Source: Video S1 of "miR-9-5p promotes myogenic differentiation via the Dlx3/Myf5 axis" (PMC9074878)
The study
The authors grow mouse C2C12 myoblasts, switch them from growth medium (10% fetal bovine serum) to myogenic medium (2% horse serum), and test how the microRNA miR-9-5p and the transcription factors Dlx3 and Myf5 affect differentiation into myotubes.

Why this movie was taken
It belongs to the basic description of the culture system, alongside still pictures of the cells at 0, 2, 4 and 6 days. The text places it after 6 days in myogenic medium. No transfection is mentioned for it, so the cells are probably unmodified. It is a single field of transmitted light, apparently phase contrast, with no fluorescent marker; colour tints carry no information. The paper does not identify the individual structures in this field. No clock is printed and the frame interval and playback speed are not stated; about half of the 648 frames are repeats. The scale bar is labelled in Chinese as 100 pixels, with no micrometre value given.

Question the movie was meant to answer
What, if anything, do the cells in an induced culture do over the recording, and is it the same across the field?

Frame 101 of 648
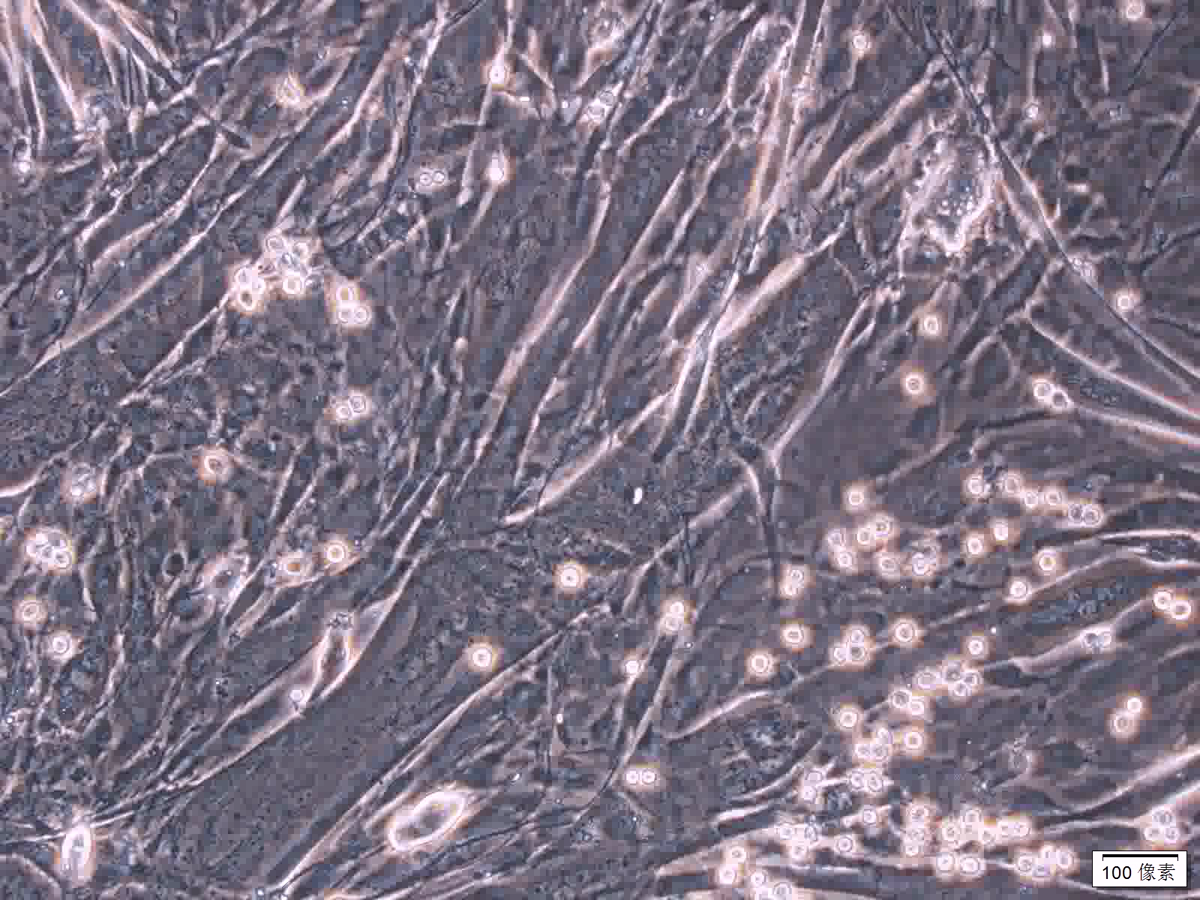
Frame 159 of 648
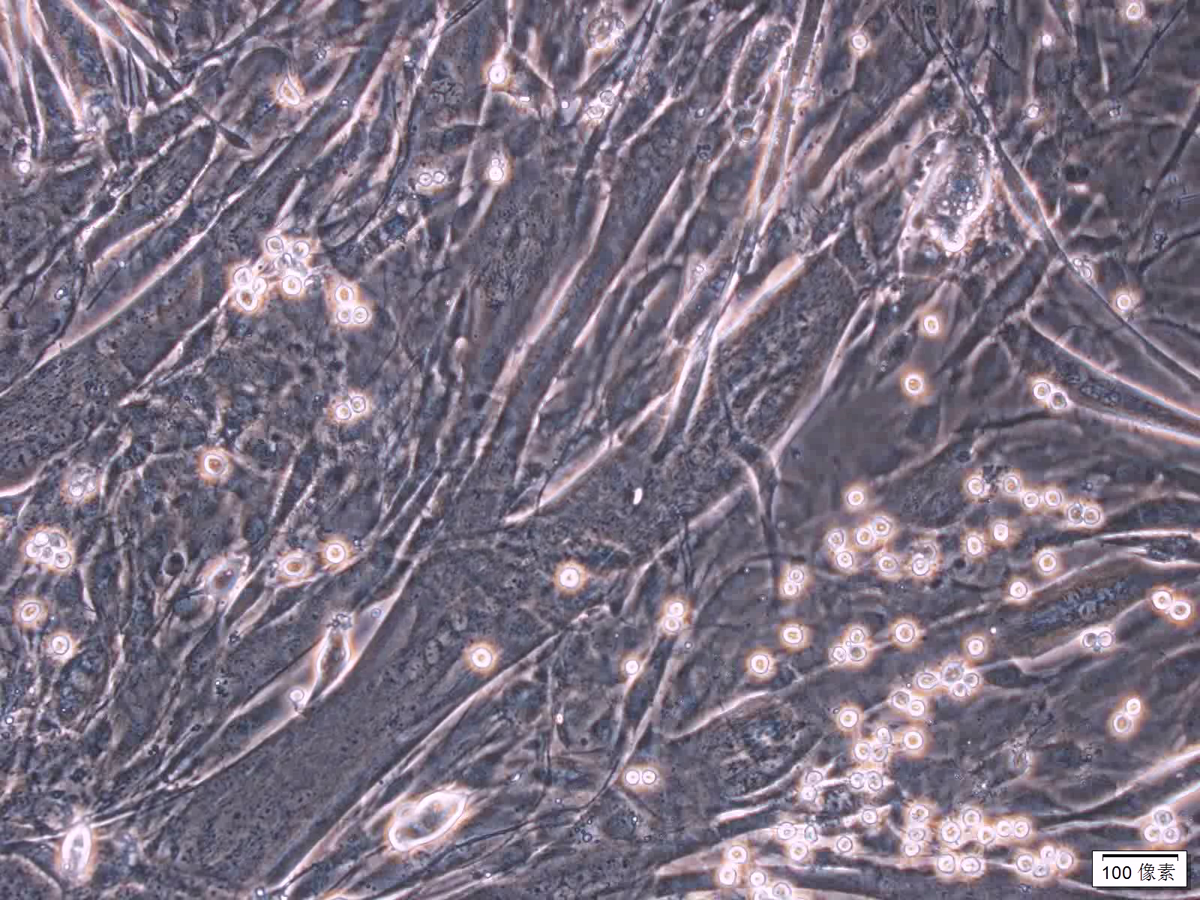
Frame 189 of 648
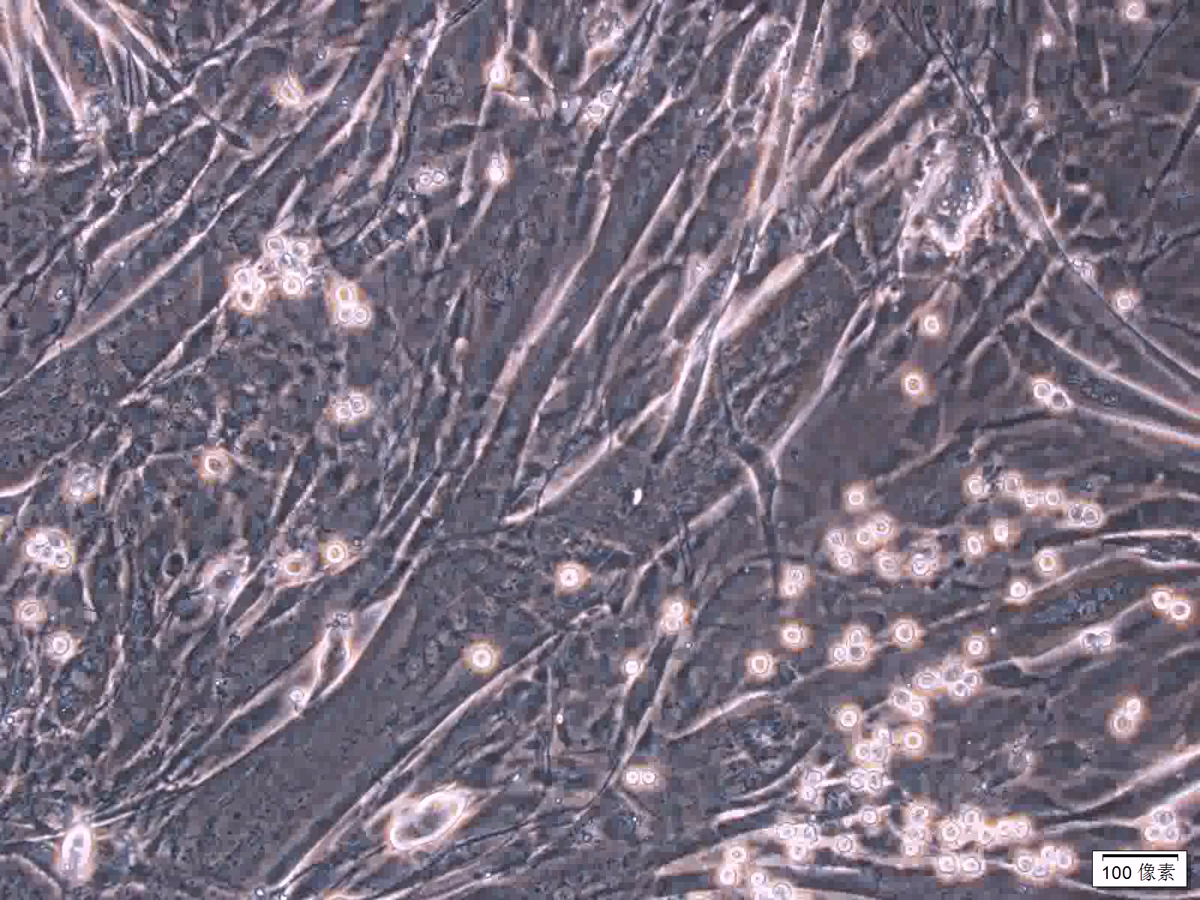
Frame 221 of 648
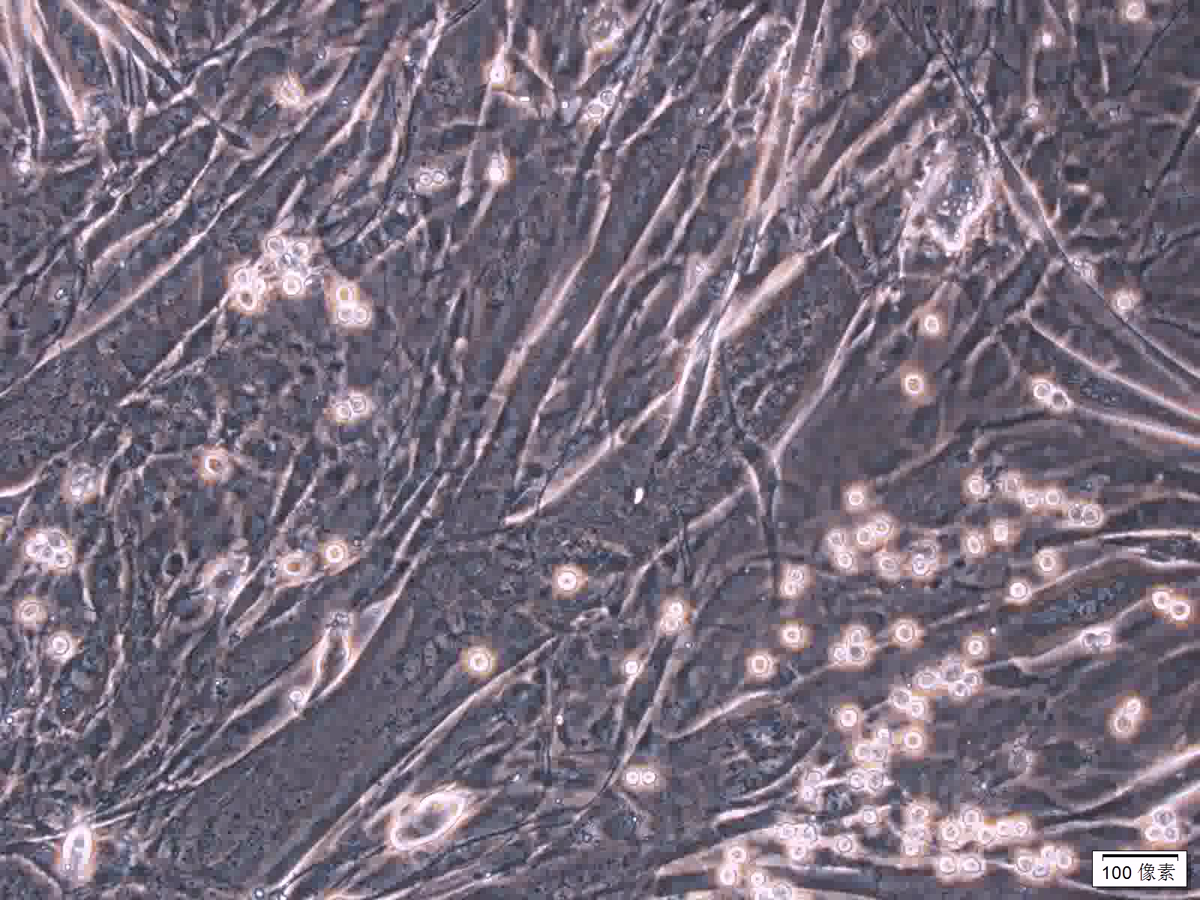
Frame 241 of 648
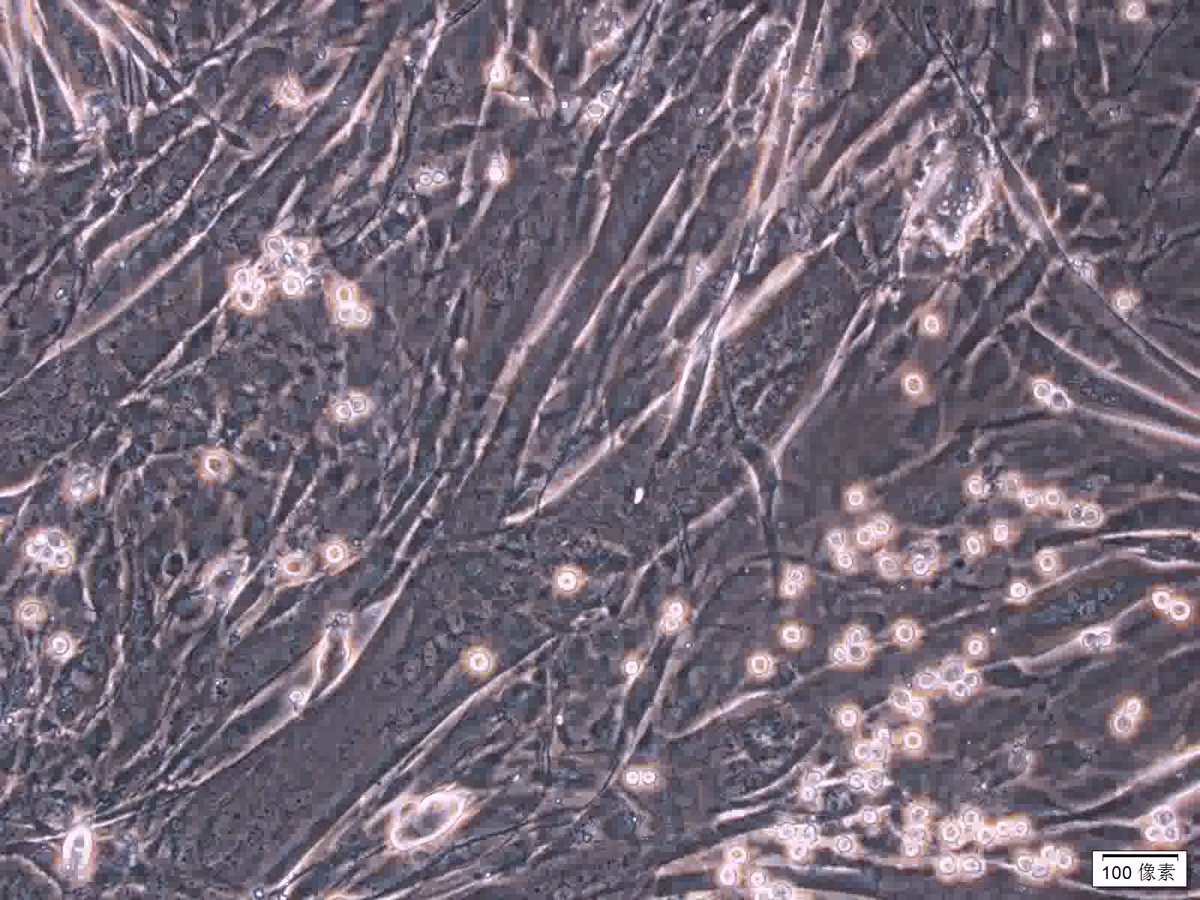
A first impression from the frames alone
A separate narrow strap moves in time with the beat, more than the cells lying between. Seen (dense tracking in the notes): it moves in step by about a third of the riders' travel, and by more than the intervening cells. Inference: simple drag should fade with distance, so this suggests electrical coupling, an unseen cytoplasmic bridge, or that both straps are branches of one syncytium. A stiff hidden attachment or matrix cable remains possible. Other fused straps, at the left edge and lower right, do not follow.

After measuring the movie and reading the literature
Second muscle strap shortens by itself, in step
In a dish of mouse muscle cells, a narrow fibre beside a large beating one is not just tugged along: on all 66 beats two parts of it move towards each other, in step with the large fibre, while the cells between the two fibres move much less.

What cannot be tested comes first: there is no calcium signal, dye, drug or cut, and no second movie. The movie can say whether one strap shortens, not what tells it to.

At the centre of the culture a large myotube beats, its two halves drawn towards its middle by 3 to 5 pixels. The first reader saw a narrower strap at the top moving in time and asked whether it was driven or dragged.

The movement is real. On 66 of 66 beats the upper strap moved, by 1.2 to 1.7 pixels. The cells between moved less but were not still: twelve patches gave 0.05 to 0.29 pixel, and exceeded 0.3 pixel on 1 to 29 of the 66 beats. A remote patch gave 0.01.

The deciding question was whether the strap slides or shortens. Traced downwards, it runs to the edge of the central tube. Its upper part moves towards the tube, at all nine points sampled; movement falls to zero near x 612, y 245; below that, three points move back the other way on 62 to 66 beats. Two sites 220 pixels apart approached on 66 of 66 beats, by a median 2.7 pixels, or 1.2 percent; the central tube shortens by 1.5 percent. Simple drag would move the strap one way and fade. Further down, the return movement is weak and then vanishes before the tube, so the tube is unlikely to be pushing it. The lower strap has little texture and is the less secure half. Video compression refreshes the picture at nearly the beat period, but the sign change survives in refresh frames alone, although the rest frames there all come from the first half.

Averaged over beats, strap and tube start together within about one percent of a cycle; single-beat timing is noisier. This suggests shared excitation. It does not separate electrical coupling from one branching cell; the strap's outline reaching the tube favours the branch slightly. Two hidden opposed attachments remain possible. The first reader's remark that other straps do not follow needs one correction: the lower-left corner also moves in step.

The paper says only that myotubes self-contract, and the figures opened show stills and expression data. The nearest published result is synchronous spontaneous firing in nerve-free rat myotubes, with the same unresolved choice (PMC5095645). In C2C12, stimulating one myotube left its neighbours silent (PMC5593883). What remains new is small: a mechanical map showing one second strap contracting about its own centre.

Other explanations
1. Passive drag by the tube: against, opposite movement of upper and lower strap on 66/66 beats, and between-patches at 0.05-0.29 px. For: those patches do move a little, most clearly beside the strap and tube. About 5 percent.
2. Hidden mechanical link: one cable could pull the upper part down but not push the lower part up across a nearly still stretch. Two opposed attachments, or part of the tube lying beneath the strap, could. Cutting test not possible. About 7 percent.
3. Common outside stimulus, or independent pacemakers: no slip in 66 beats argues against independence; the Methods mention no pacing and the text says self-contract; remote patches are still. About 3 percent.
4. Compression artefact: sign change survives in refresh frames. Under 2 percent for the upper strap, about 5 percent for the lower.

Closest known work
PMC5095645 (opened) is nearest: in nerve-free rat primary myotubes, electrode arrays record near-synchronous spontaneous potentials, attributed to one myotube, to partly fused electrically coupled neighbours, or to branches; the authors did not discriminate. Same: synchronous spontaneous activity and the same ambiguity. Left as new: a mechanical map, in C2C12, of a second strap converging on its own interior point.
PMC5593883 (opened): light-stimulating one C2C12 myotube raised calcium throughout it and not in adjacent cells; this leans towards shared cytoplasm here.
PMC4650824 (opened): C2C12 myotubes hardly show robust spontaneous contraction under conventional culture.
PMC3534077 (abstract only): electrically paced contraction of about 80 percent of myotubes.

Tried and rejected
Stage shake (field-median shift at most about 0.24 px, a check, and remote patch 0.01 px). Keyframe artefact. Scrambled-frame null. Strap v tube beat-amplitude correlation 0.86: partly a sampling effect, not used. Weak or contrary sites: (545,375) moves up-right with the beat but its raw-trace correlation is only 0.58 in size and its upward step exceeds 0.2 px on just 16/66 beats; (520,450) moves sideways, with the tube, not along the strap. Conduction delay: cannot be measured, no clock and about 5 samples per beat. Dense flow covered file frames 1-597; local tracks covered all kept frames. A first statement that the between tissue never moves (0/66) was narrowed after twelve patches were tested.

